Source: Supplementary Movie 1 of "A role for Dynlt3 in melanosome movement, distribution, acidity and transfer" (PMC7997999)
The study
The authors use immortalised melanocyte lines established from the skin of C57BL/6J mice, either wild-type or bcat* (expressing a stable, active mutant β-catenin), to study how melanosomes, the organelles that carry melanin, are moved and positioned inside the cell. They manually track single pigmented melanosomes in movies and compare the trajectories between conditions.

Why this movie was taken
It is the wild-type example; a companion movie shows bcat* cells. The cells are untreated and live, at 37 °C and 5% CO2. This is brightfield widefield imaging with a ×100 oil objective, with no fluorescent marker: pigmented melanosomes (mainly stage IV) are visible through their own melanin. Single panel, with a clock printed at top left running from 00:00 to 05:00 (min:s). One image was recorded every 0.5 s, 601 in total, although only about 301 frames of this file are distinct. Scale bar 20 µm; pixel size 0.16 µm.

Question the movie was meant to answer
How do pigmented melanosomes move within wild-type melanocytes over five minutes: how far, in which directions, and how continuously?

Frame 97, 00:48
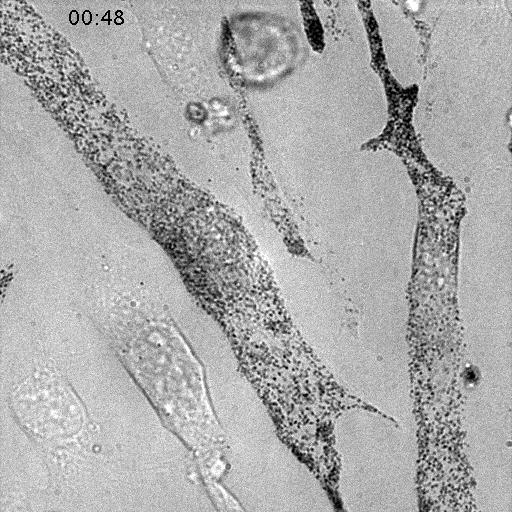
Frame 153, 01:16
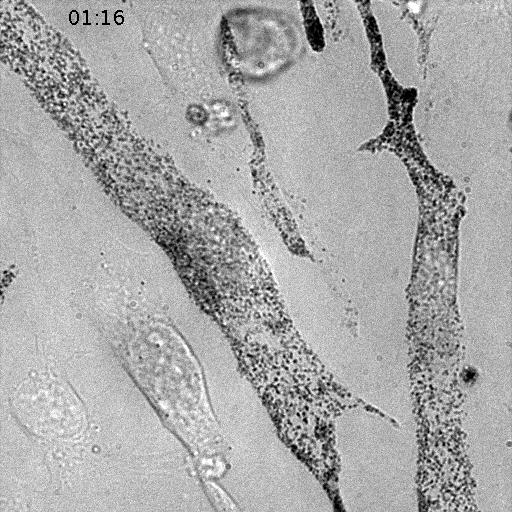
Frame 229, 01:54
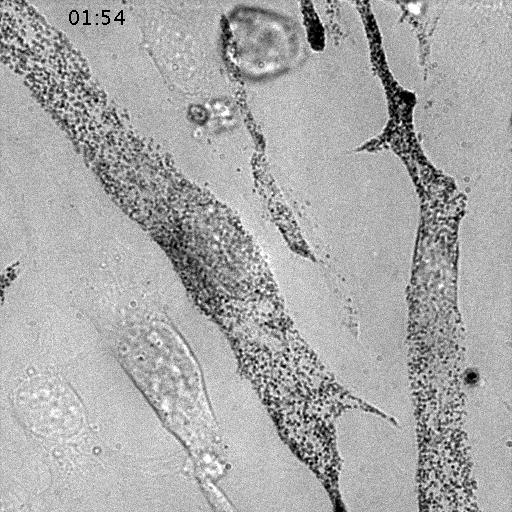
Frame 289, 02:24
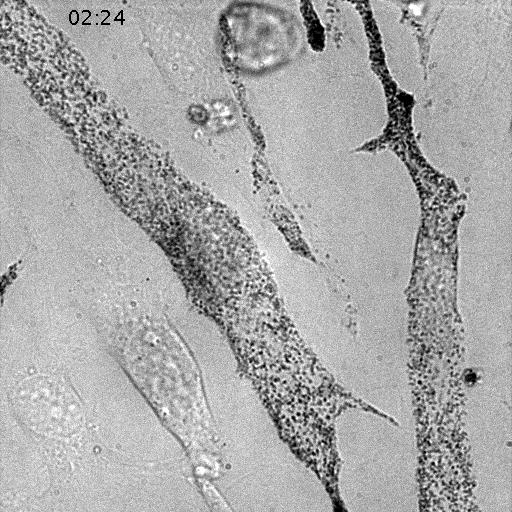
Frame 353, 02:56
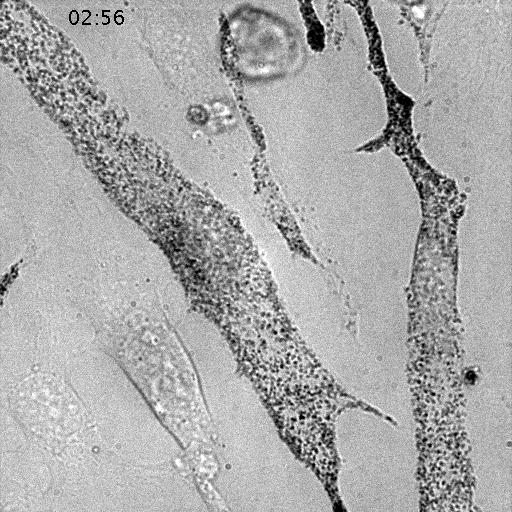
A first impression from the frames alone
Isolated melanosomes in thin cytoplasm all move outward, while traffic in the large cells is balanced. Seen: sparse granules beside the dense pigment shift repeatedly toward and past the tip; the three followed throughout moved 1.9, 3.2 and 5.4 µm outward, with pauses. Calculated: the farthest averages about 0.02 µm/s, with a 28 s stretch near 0.06 µm/s. Inference: these averages are slow enough for carriage by an extending sheet, although paused motor runs could also give them. Unequal distances argue against rigid carriage, but a stretching sheet would also give unequal distances. A whole-cell average would hide this directional subset.

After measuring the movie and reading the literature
Pigment granules in two thin margins creep outward
In one wild-type pigment-cell movie, most pigment granules in two thin zones beside dark cell processes crept outward by about 0.3 to 0.4 µm per minute while those in the lower half of a large neighbouring cell showed no net drift, but whether motors or flowing cytoplasm move them is untested.

What would decide this finding is missing: nobody can compare the granules with the sheet that holds them, because its edge is too faint to track, and the movie has no motor or cytoskeleton perturbation. Cause is therefore untested; what follows is seen in two zones of one movie.

The first reader followed three granules beside a slender process, all going outward. Tracking the zone gives 14 tracks at 7.0 nm/s outward, 11 out and one in. Three of these I had added by hand, and they are probably the reader's own. Without them, the position rule alone still gives 11 tracks at 5.0 nm/s (CI 2.3 to 7.9), 8 out and 1 in. The reader's fastest granule is real: 5.0 µm, with 28 s at 0.063 µm/s.

"All" is too strong. One granule goes inward, the zone turns inward in the last 50 s, and just beyond the tip the strand and fan show no net bias. The large cells are only loosely balanced: one region has zero drift (113 out, 108 in), another is slightly outward and the right cell slightly inward. Drifts of similar size occur elsewhere in the field.

A second thin zone, beside a dark bulb, repeats the bias: 32 track pieces at 7.0 nm/s, 23 out and 1 in; counted once at 150 s, 8 of 11 out and none in. The bulb itself moves less than a pixel. I chose this zone from a drift map, so its interval is optimistic. The bcat* movie could not test it.

Motors or flow? In zone 1 the dense pigment front advances at 5.0 nm/s, the same as the typical granule, faint spots lean outward, and zone, strand and fan turn together. That favours creep of the cytoplasm. Yet one granule runs 3.3 µm in 70 s and stalls, some neighbours separate from 1 to 4 µm while others keep their spacing, and the second zone moves past a still bulb. I favour creep with a few faster runs (50%) over pure motor bias (30%).

The paper pools randomly chosen granules and reports overall balance; in what I read and viewed, including Supplementary Figs 6 and 7, it does not divide them by position. The nearest opened paper, PMC4131108, already describes slow myosin Va and actin-driven outward transport at about the rate of dendrite extension. What remains is a small local case of a known kind.

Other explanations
1. Outward-biased motor transport without flow: about 30%. FOR: zone 2 against its nearly still bulb; low step correlation between neighbours in zone 2 (-0.05, 0.00); runs and stalls. AGAINST: zone 1 step correlation is 0.15 to 0.21, slightly above the large cell's 0.10 to 0.13, on few pairs and without a CI; a steady flow adds no step correlation anyway; zone 1 mean equals the front's pace; late shared reversal.
2. The granules belong to another cell's thin process lying alongside, so 'outward' is uncertain: about 10%. FOR: cell of origin not visible. AGAINST: flanks run parallel to the dark processes; the zone 1 strand ends in a fan whose filament lengthens away from the process.
3. Chance: about 5%. Zone 1 was preselected by the reader; I chose zone 2 from a drift map, so its CI is optimistic, and track pieces are not independent granules.
4. Stage drift or whole-process displacement: about 5%. Cell-free patches are fixed.

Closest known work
Nearest: PMC4131108 (opened, passages). Same: mouse melanocytes, slow myosin Va and actin-dependent centrifugal transport, described as similar in rate to dendrite extension and possibly coordinated with it. Differs: from the passages read it rests on pigment distributions, not single tracks in thin margins. Left as new: only the measured local bias in two zones of one movie.
PMC3425493 (opened, passages): human melanocytes, TIRF; outward and inward granules have similar speeds and displacements; no regional excess in what I read.
PMC7359353 (opened, passages): Rab27a, SPIRE1, formin-1 and actin tracks; mechanism.
PMC5482976 (opened, passages): endogenous kinesin-1 minimal in centrifugal transport.
PMC4316160 (not opened, search entry only): Rab1A and kinesin-1 anterograde transport.

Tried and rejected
Rejected: "all outward" and bias past the tip; the claim that zone 1 granules outpace the front on average, which vanished without tracks 12, 35 and 57. Patch correlation of the dense core gave -0.4 to +1.0 µm, smaller than the front advance and possibly biased low; two upper core patches (y 185-205) went slightly inward, which counts against a creep of the whole process. Sheet-edge tracking: too faint. Movie 2: no bias in one sheet-like zone; drift in two thin processes of unknown polarity. One script stopped on a library option, fixed in the next.

